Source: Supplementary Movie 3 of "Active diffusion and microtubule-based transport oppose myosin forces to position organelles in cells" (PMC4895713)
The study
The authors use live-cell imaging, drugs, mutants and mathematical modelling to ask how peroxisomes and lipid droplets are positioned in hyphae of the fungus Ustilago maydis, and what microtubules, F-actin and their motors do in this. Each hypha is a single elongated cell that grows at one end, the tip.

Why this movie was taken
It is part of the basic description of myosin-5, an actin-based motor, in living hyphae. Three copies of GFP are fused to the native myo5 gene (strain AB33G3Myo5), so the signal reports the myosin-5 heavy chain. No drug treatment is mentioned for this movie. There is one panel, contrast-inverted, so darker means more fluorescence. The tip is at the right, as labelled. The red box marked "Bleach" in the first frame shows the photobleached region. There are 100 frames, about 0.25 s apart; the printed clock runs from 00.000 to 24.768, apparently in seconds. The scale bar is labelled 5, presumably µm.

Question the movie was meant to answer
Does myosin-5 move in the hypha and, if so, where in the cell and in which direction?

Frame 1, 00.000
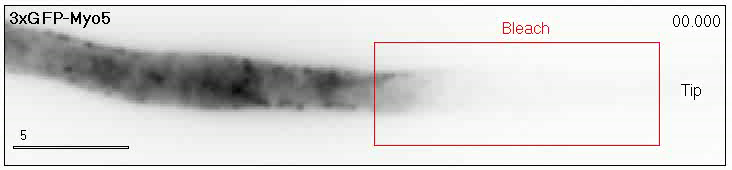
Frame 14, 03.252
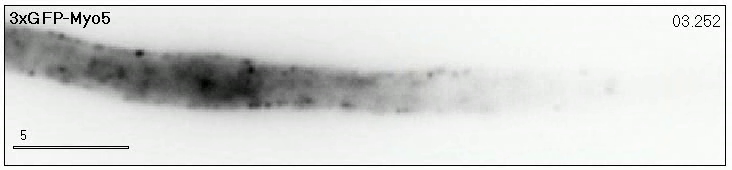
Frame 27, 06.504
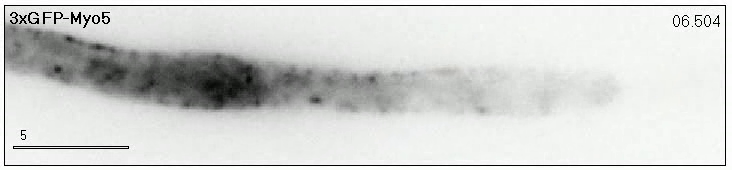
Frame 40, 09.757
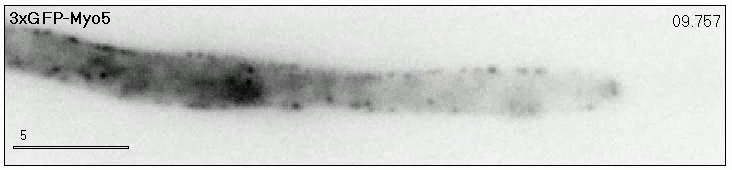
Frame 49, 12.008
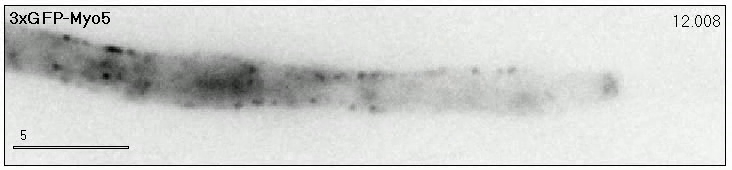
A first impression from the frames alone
Myosin-5 movement is almost all one-way, so the motor may push the cell contents tipward. Seen: puncta on both margins move mainly tipward (81 tipward to 6 rearward among the tracks counted in the summary). Many creep at 0.2-0.4 µm/s rather than making quick runs, and no comparable rearward return is visible. Known: a loaded actin motor exerts force on its cargo, and organelle positions depend on the balance of motor forces. Inference: many slow, loaded motors along the whole cortex could drag vesicles, larger organelles or adjacent cytoplasm toward the tip. This could be a general polar bias that microtubule motors and random mixing must oppose, and not only a vesicle supply line. The movie shows no organelle, so the drag is untested here.

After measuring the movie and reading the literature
Myosin-5 moves tipward and drifts organelles: already published
In the one cell filmed, 50 of 55 moving myosin-5 spots along the cell edge went towards the growing tip, and the idea that such traffic slowly shifts organelles to the tip is the source paper's own conclusion, tested there with drugs and a mutant.

A fungal hypha grows at one end and must be fed by motors that carry secretory material there. The first reader saw that myosin-5 spots along both edges travel almost only to the tip, often slowly, and proposed that this traffic might push the cell contents tipward against microtubule transport.

What this movie cannot test comes first. It has no organelle label, no drug and no mutant, and my attempt to measure bulk movement of the interior failed. The published drift, itself a model fit, would be about a quarter of a pixel over the recording.

The movement is real in this one cell. Of 55 displaced cortical tracks, 50 went tipward; with looser linking, 63 of 73. Behind the bleached region it is 23 of 26, so it is not just refilling of a bleached zone. The tip stays in place, shuffled frames give equal directions, and linking in reversed time gives identical counts. The interior shows at most a weak lean. The same tracker on peroxisomes in Movie 1 gives no tipward excess, although it does give an unexplained rearward one, 101 to 164.

The slow speed is less secure. Tracked spots move at 0.2-0.3 µm/s, but implanted spots of typical brightness were found 37 times in 40 at 0.3 µm/s and only 9 in 38 at the paper's 1.29 µm/s. Slow spots exist; the absence of fast ones is not shown. By hand, Fig 3a also gives about 0.28-0.8 µm/s, so the mismatch with the text is worth noting but unexplained. That slow means loaded is an inference from speed alone, and the authors estimate that most moving signals are single motors.

The source paper already makes and tests the main argument. It reports 89.6% tipward myosin-5, citing this movie. Without microtubules peroxisomes move to the tip; with latrunculin A, or without myosin-5, they largely do not, though latrunculin leaves a small apical rise. Lipid droplets also cluster without microtubules, and latrunculin prevents it. The authors propose an unspecific apical flux opposed by microtubule transport, draw a cortical 'zone of polar drift' and model it. They found no co-migration of motor and peroxisome and a drift some 3,000 times slower than the motor, which argues against direct dragging. How the force is passed on remains inferred.

Verdict: a sound observation and a shrewd inference, but the published conclusion of the source paper, so low in novelty.

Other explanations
1) Stage drift, growth or tracking bias: tip fixed, linking time-symmetric, shuffles unbiased, Movie 1 not tipward. Under 3%.
2) Rearward spots bleached or missed: behind the bleach edge 23 of 26 still go tipward, and rearward implants are recovered about as well as tipward ones. Fast dim rearward runs could be missed as easily as tipward ones. About 5%.
3) Vesicle supply with no mechanical effect on organelles: not excluded by this movie; the myo5 deletion and latrunculin results argue against it, though both could act through altered growth or actin (inference). 10-15%.
4) Actin or microtubule polymerization causes the drift: the authors argue actin treadmilling would be retrograde and microtubules are antipolar. About 5%.
5) Slow tracked speed. Tracking favours slow spots (9/38 against 37/40 recovered): the likeliest contributor. Pauses, brighter clustered spots, or light stress from the 405 nm bleach are also possible. Load as main cause: about 10%, untested.

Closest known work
PMC4895713 (opened; the source) is the nearest: same observation, same interpretation, and the reader's proposed tests largely done. Left as new: nothing on direction or drift; only the untested remark that trackable spots are slow.
PMC3237463 (opened at keyword passages): Aspergillus GFP-MYOV concentrates at the apex, consistent with vesicle delivery; the passages read show no organelle drag.
Not opened, abstract openings only: PMC7054987 (mouse oocytes, actin-vesicle activity gradient nonspecifically centres large objects); PMC4591342 (plant myosin XI compartments and streaming); PMC13680970 (indirect effects of one organelle's motion on others in plants).

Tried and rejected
Automatic edge detection failed in places; edges were redrawn by hand for checks. The whole-cell mask of a check spilled outside the cell; only its shuffle and reversal controls are used. A 12 px link radius there weakened the bias (57:14), as false links grow. Interior bulk drift by phase correlation scattered (-6.4 to +1.9 px) and is not used; the published drift would be about 0.25 px over the movie, below its error. My first statement that fast spots 'would mostly be found' came from bright implants (28/38) and is withdrawn: at median brightness 9/38 are found. The 1.29 µm/s kymograph null has no dim positive control, so it does not count as absence. Movie 1's count (101:164) is only a bias check. A check failed on a syntax error.

